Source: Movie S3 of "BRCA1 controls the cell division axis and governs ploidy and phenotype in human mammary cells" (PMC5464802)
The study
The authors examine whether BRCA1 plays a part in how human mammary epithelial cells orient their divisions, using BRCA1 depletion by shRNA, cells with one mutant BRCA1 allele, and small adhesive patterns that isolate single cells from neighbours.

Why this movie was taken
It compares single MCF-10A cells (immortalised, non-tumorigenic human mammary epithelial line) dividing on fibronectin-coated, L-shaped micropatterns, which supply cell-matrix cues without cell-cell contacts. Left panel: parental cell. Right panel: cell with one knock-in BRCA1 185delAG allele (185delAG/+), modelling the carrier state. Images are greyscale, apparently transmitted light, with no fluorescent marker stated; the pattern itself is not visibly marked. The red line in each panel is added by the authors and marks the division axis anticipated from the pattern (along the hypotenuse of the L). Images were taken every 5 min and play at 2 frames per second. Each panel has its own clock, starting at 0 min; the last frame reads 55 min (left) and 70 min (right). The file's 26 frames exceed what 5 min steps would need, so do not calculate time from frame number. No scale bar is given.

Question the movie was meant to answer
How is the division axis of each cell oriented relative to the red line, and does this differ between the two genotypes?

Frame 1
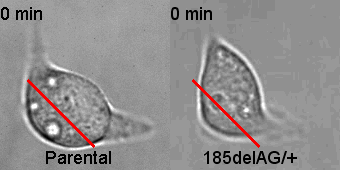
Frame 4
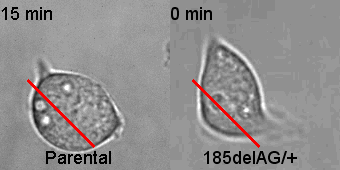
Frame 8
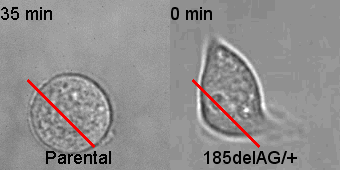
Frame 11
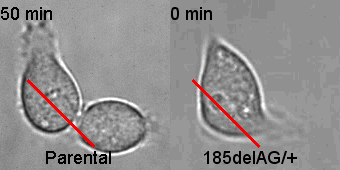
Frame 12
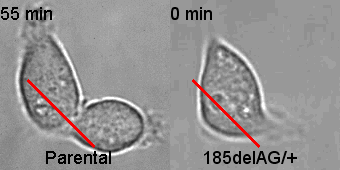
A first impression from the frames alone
Both cells divide near the long axis they had before rounding, so the difference could begin with pre-mitotic shape rather than with how the spindle reads the matrix. Seen: the parental body is elongated roughly along the authors' line at 0 min and later furrows about 10° from it. The 185delAG/+ body at 0 min is taller along one arm, and it divides within about 20° of that direction, roughly 45 to 50° off the line and nearly perpendicular to the arm it holds longest. Both pass through a near-circular stage that has no current long axis. Known: some cells can align division with a remembered interphase long axis. Inference: one shape-memory rule would cover both cells. The mutant allele might then act earlier, on how evenly the cell spreads over the two arms, or the mutant cell may simply have started lopsided by chance. Last-held adhesion fits the mutant cell poorly, because its last shape before the circle (10 min) points along the other arm.

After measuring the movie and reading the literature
Division match to earlier shape is not robust
One normal and one BRCA1-mutant cell each divide roughly along the long axis their main body had in the first frame, but for the single mutant cell this depends on how and when its outline is drawn, and three of four differently perturbed cells in the sister movies clearly break the rule while the fourth is ambiguous.

The decisive test cannot be run here: only one 185delAG/+ cell is filmed, and no figure seen gives pre-mitotic shape against division angle per mutant cell. The first reader proposed that both cells divide along the long axis they had before rounding, so the mutation might act on shape and not on how the spindle reads the matrix.

Seen: the parental body lies at about 28° at 0 min and the cell elongates at 24-29°. That is 16-21° from the authors' line, not 10°, but close to its earlier axis. The mutant's in-focus body lies at 78-91° at 0 min, and it divides at 103° then 94°.

The mutant match is fragile. Its thin extension also occupies the horizontal arm; with extensions included, hull axes nearly coincide, 40° parental and 44° mutant, though a polygon leaves the mutant 12° more upright. By 10 min the mutant has let go of the vertical arm and points along 0°, almost perpendicular to its later division. In HeLa and 3T3 cells such a late axis predicts division better than the interphase axis; this cell disobeys.

Sister movies test the general rule. Both controls fit (2 of 2), but there shape and pattern coincide. Of four perturbed cells, three clearly miss their pre-rounding axis, by 48-90°: one BRCA1-depleted and two HMMR-overexpressing. The fourth counts for neither side: its daughters lie across the hypotenuse, but Fig. 4D draws its anaphase spindle along it. Also against my reading, one of the three comes within 27-36° of a faint last shape, and Fig. S3A shows knockdown cells spreading slightly more than control. None of these is a 185delAG/+ cell.

The source paper already measures division against the G2 long axis and finds knockdown cells often off it. For the mutant it shows scattered angles on the L and a lower lateral NUMA ratio. The 2022 follow-up measured only cells spread on the L and found silenced cells unchanged in shape. That interphase shape can guide a rounded cell is established.

Retraction history remains possible: the mutant's centroid shifted along 95-101° while rounding, but the same measure fails in three of five other cells.

I infer coincidental alignment in one poorly coupled cell (about 62%). Shape-first is unsupported but not excluded (17%); cause is untested. Side note: Fig. 6A labels as 40 min an elongated mutant cell resembling the movie's 60-min frame.

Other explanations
1. Shape memory covers both genotypes and the mutant acts on pre-mitotic spreading (first reader): about 17%. For: body-only axes at 0 min fit within about 25° in 2 of 2 cells; knockdown cells spread slightly more in Fig. S3A. Against: the mutant's 10-min shape contradicts it; footprint hull axes are alike; 3 of 4 perturbed cells break it; the paper reports no noticeable change in mutant adhesions, though from one image per stage with no counts (Fig. S4B); the 2022 follow-up measured only cells spread on the L and found silenced cells no different in shape.

2. Retraction history sets the axis: about 13%. For: from 0 to 20 min the mutant's top edge moved 47-48 px and its centroid shifted 28-31 px along 95-101°, close to its division at 94-103°. PMC4910015 links edge retraction to spindle axis. Against: centroid shift is 82° from the division in S1 NHP (140° against 58°), 72-78° in S1 shBRCA1 middle, about 78-90° in S1 right (cytokinesis axis), and about 26-38° in both S2 +dox cells, so it fails in 3 of 5. It is not independent of where the body lay. PMC4910015 also says retraction speed itself is not the cue.

3. Last-held adhesion or long prometaphase axis (PMC12193269): about 4% for this mutant cell. Against: at 10 min it points along 0°, division is at 94-103°.

4. Pure outline or threshold error in the body axis: about 4%. Against: elongation is visible by eye and survives three thresholds.

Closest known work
PMC5464802 (source, opened by passages): nearest overall. Same cells; measures division against the G2 long axis for knockdown; no shape-against-angle regression for the mutant on L patterns.

PMC9033786 (opened by passages): same group, 185delAG/+ and other variants on L patterns; only fully spread cells measured; BRCA1-silenced cells did not differ in shape. No per-cell shape regression in passages read.

PMC7521479 (opened by passages): interphase long axis can pass to the spindle through rounding by LGN patterning. Same general rule, HeLa, no BRCA1.

PMC12193269 (opened by passages): long prometaphase axis predicts the spindle better than the interphase axis when they differ (HeLa, NIH/3T3). The mutant cell here does the opposite.

PMC4910015 (opened by passages): edge retraction at rounding correlates with spindle axis; HeLa, no BRCA1.

PMC7614879 (abstract opening only): Ras severs retraction fibres that carry memory of interphase shape.

Left as new: only an untested hypothesis for 185delAG/+ cells, resting on one cell.

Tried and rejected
- Body segmentation at three thresholds, red line and text masked. The parental circular stage (35 min) gave ratio 1.03-1.07 with no stable axis, as it should; furrowing cells gave clear axes.
- A first segmentation filled the text area with the median and could clip the lower edge; replaced in a check.
- Whole-footprint hand outline: removes most of the difference in starting axis.
- Last shape before rounding: fails for the mutant; in perturbed cells it fails for both S2 cells and is only 27-36° off for S1 middle.
- Body-only outlines of the S1/S2 cells gave the same start axes as whole outlines within about 10°, except S1 right at 0 min, 58-60° against 45-50°.
- Centroid shift on rounding: fits the mutant, fails in 3 of 5 others. The mutant 0-5 min shift is unreliable because the tail enters the mask.
- The automated S1 right late frame (77°) merged two daughters; replaced by a hand estimate, then found to conflict with the anaphase line in Fig. 4D, so that cell is no longer counted as a clear failure.
- An earlier statement that all four perturbed cells divide 70-90° off was too strong; corrected to 3 of 4, 48-90°.
- Searches: no paper regressing division angle on pre-mitotic shape in BRCA1-mutant cells found.

